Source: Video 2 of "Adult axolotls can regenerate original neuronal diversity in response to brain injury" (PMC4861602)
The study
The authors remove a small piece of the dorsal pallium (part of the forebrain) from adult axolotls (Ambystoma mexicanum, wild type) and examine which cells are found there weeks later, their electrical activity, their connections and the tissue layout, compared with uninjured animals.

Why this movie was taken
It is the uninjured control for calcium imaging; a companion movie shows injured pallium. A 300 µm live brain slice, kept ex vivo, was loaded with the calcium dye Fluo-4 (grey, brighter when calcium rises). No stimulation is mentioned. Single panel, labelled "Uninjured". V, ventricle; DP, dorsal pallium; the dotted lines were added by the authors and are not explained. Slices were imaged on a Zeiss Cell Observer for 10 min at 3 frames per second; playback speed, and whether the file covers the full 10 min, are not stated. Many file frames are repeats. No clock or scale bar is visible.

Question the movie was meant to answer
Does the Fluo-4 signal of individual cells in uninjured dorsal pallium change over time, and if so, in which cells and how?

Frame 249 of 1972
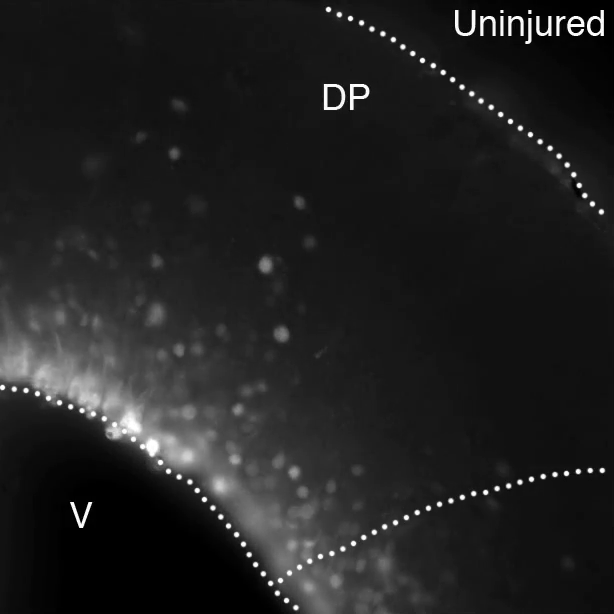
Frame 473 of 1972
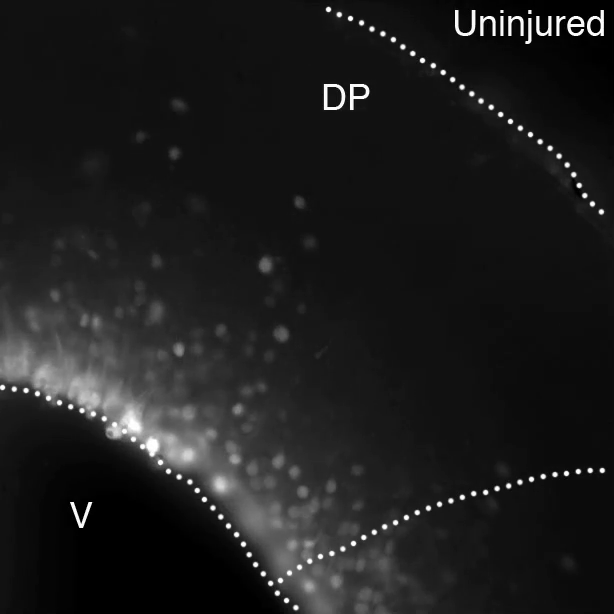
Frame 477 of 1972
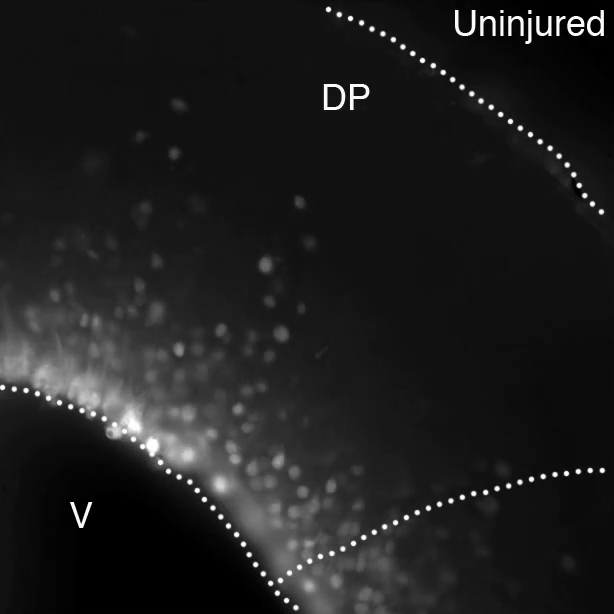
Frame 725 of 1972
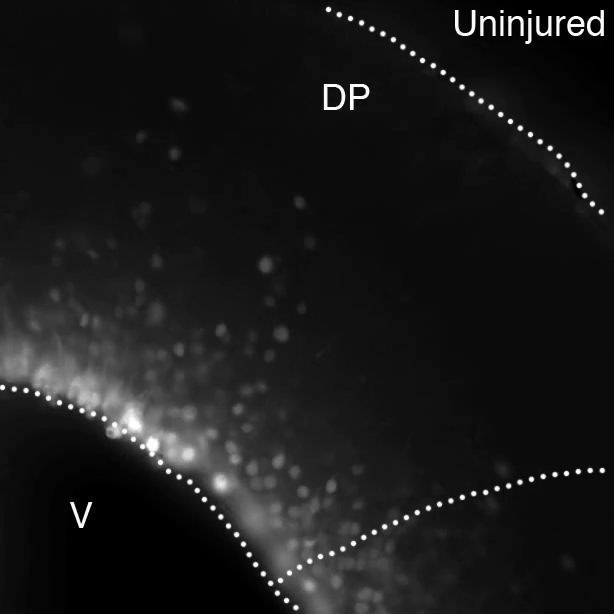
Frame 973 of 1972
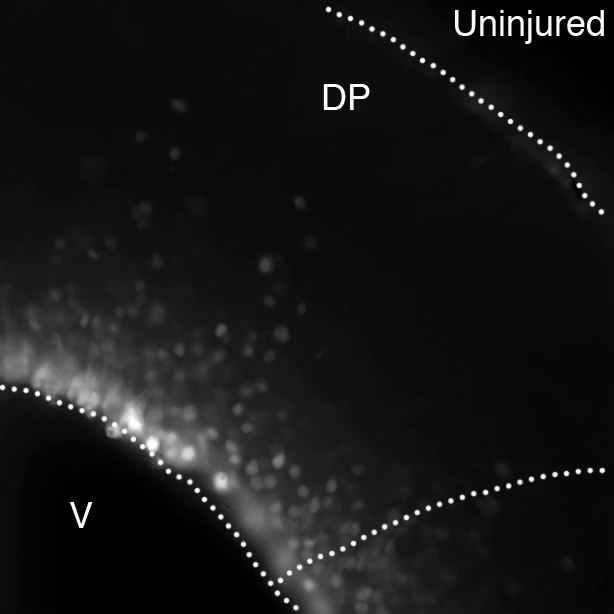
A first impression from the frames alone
One abrupt shared calcium rise, in two steps, crosses the regional border with an apparent lag. Seen: many faint somata brighten together between frames 473 and 477. Notes: about 65 of some 240 tracked spots are up by 485, in two steps, and most recover by about 550. At 477, cells in dorsal pallium had made about 86% of their rise and cells beyond the border about half. Established: recurrent excitation can synchronise neurons. Inference: a rare network burst recruited the two regions in sequence, so the border may not be a functional barrier. The two steps could be two bursts, two recruited groups, or an artefact of repeated and compressed frames. A shared event in uninjured, unstimulated tissue matters because it sets the baseline for network function.

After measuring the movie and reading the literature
One shared double calcium rise in salamander forebrain
In one unstimulated slice of uninjured axolotl forebrain, 68 of 251 tracked cells, on both sides of a drawn regional border, brightened together in two quick steps, once in the whole recording, while the layer lining the ventricle stayed nearly flat; the cause was not tested.

What could not be tested comes first: there are no blockers, no electrode, no second uninjured movie, and only every fourth frame. Cause is inference.

Most of the film shows scattered cells changing singly. Once, many change together. Between frames 473 and 477, 66 of 251 tracked cells step up, against about four in the steps before and at most ten when traces are shuffled in time. By a looser measure 68 respond, 53 of 213 in dorsal pallium and 15 of 38 beyond the border; pre-event windows give about 15 by chance, so the excess is nearer 53. By frame 549, 54 of 68 are below half of peak.

This is tissue, not optics: the image does not move, the ventricle does not change, and the ventricular lining stays nearly flat while the cell zone beside it jumps. It falls off the codec's cycles.

Two steps are present. Forty cells take both and only five the second alone, and the diffuse signal dips between them on both sides. But the dip is not general: 28 of 68 cells fall at 481, 24 keep rising. Two bursts in overlapping cells is the better reading, not a proven one.

The lag is only apparent, as far as these frames show. Cells beyond the border had made 53% of their rise at 477 against 80% in dorsal pallium, but 11 of 14 non-ramping ones were already clearly up. What differs is the weight of the second step, 0.77 of the first beyond the border against 0.31. Compression of dim cells could contribute, and a sequence faster than about 1.2 s is untested. That the event spans the border is seen; that it travelled across it is not.

The injured movie has two weaker single-step events, strongest as a regional signal in the lesion bulge, but their cell counts (31 and 25 of 337) barely exceed quiet windows. The paper's raster has columns near 209 and 267 s that match them, giving about 0.296 s per frame; assumed equal here, the two steps are about 2.4 s apart.

The paper describes single-cell transients and, in the passages found, not synchrony. Blocker data come from one sample injured-pallium neuron. Population bursts are well known in immature rodent slices; I found no adult amphibian case. One event in one slice may also be slice stress. Raw frames from the five uninjured animals would settle frequency and timing.

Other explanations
1. Sequential recruitment across the border (first reader). For: fraction at 477 is 0.53 vs 0.80; 3/14 non-ramping beyond-border responders are not yet clearly up; a sustained riser lies beyond it. Against: 11/14 are already up; DP cells near the border are intermediate (median 0.72; near vs beyond p=0.29); no trend with distance inside DP (p=0.38). A lag under about 1.2 s cannot be tested here. 0.12.

2. Two different cell groups. Against: 40 cells take both steps, only 5 the second alone. 0.05.

3. One long rise rather than two bursts. For: 24/68 cells rise at 481. Against: 28/68 fall, and the diffuse signal dips on both sides. 0.2 as an account of the two steps.

4. Lamp, focus or motion artefact. Against: non-responders, lining and ventricle nearly flat; shift <=0.02 px; slow decay. 0.02.

5. Codec artefact. Against the event: off the 24- and 250-frame cycles. Against the dip: shared rises in the injured movie, with the same cycles, show no comparable dip. It may still bias weak cells and so the region difference; not excluded.

6. Slice stress, or a disturbance that really excited the tissue. For: a single event; a few cells stay high for tens of frames. Against: most cells recover. Not testable; 0.2.

7. Wave in ventricular-lining glia. Against: lining nearly flat. 0.03.

Rivals 1-3 concern the pattern and 4-7 the cause, so the numbers do not sum to one.

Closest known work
Nearest opened: PMC5572250 (passages), review of giant depolarising potentials: synchronised network events with calcium rises in immature rodent hippocampal slices at 0.05-0.5 Hz, ending after the first postnatal week. Same: spontaneous population events in a forebrain slice. Differs: mammal, immature, recurrent; here adult salamander and once in the film.

PMC12177116 (opened, passages): spontaneous calcium activity, 1-14 events/min, in cultured adult axolotl telencephalic cells. Same species and tissue; differs in being culture, no shared event in the passages found.

PMC4861602 (source, opened): same data; shared events visible in the apparently injured raster, not described.

PMC8663723 (not opened; abstract): spreading depolarisation and seizure-like events in mouse hippocampal slices, slowly propagating; a stress analogue.

Left as new: one two-step shared event spanning DP and its neighbour in uninjured adult axolotl slice. Nine searches of open-access titles and abstracts found no such report; absence there is weak evidence.

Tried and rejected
- Peak size as the cause of the lower fraction beyond the border: no overall dependence (rho -0.04). Matched bins: 0.79 vs 0.61 (p=0.44) in weak cells; 0.85 vs 0.28 (p=0.004, 5 cells) in medium cells.
- A wave inside DP: rho 0.12, p=0.38. Fraction does fall with image x (rho -0.36, p=0.003), which goes with the regional difference.
- Leader cells at 469-473: 4 spots, equal to background.
- 15 apparent decreases: mostly brighter surround; few raw values fall.
- My earlier claim that shared events in the injured movie are local to the bulge: too strong. Only 10/31 and 9/25 responders are in the bulge, and those totals (31, 25 of 337) hardly exceed quiet windows (mean 8.3, 95th percentile 24.8, maximum 43). The bulge's regional signal does step up (3.1 and 2.0 grey levels; upper DP 0.5 and 0.35; lower DP 0.06 and 0.2).
- Injured-movie peaks at 249-253 and 497-501: keyframe resets.
- Fewer events afterwards: bleaching lowers detection.

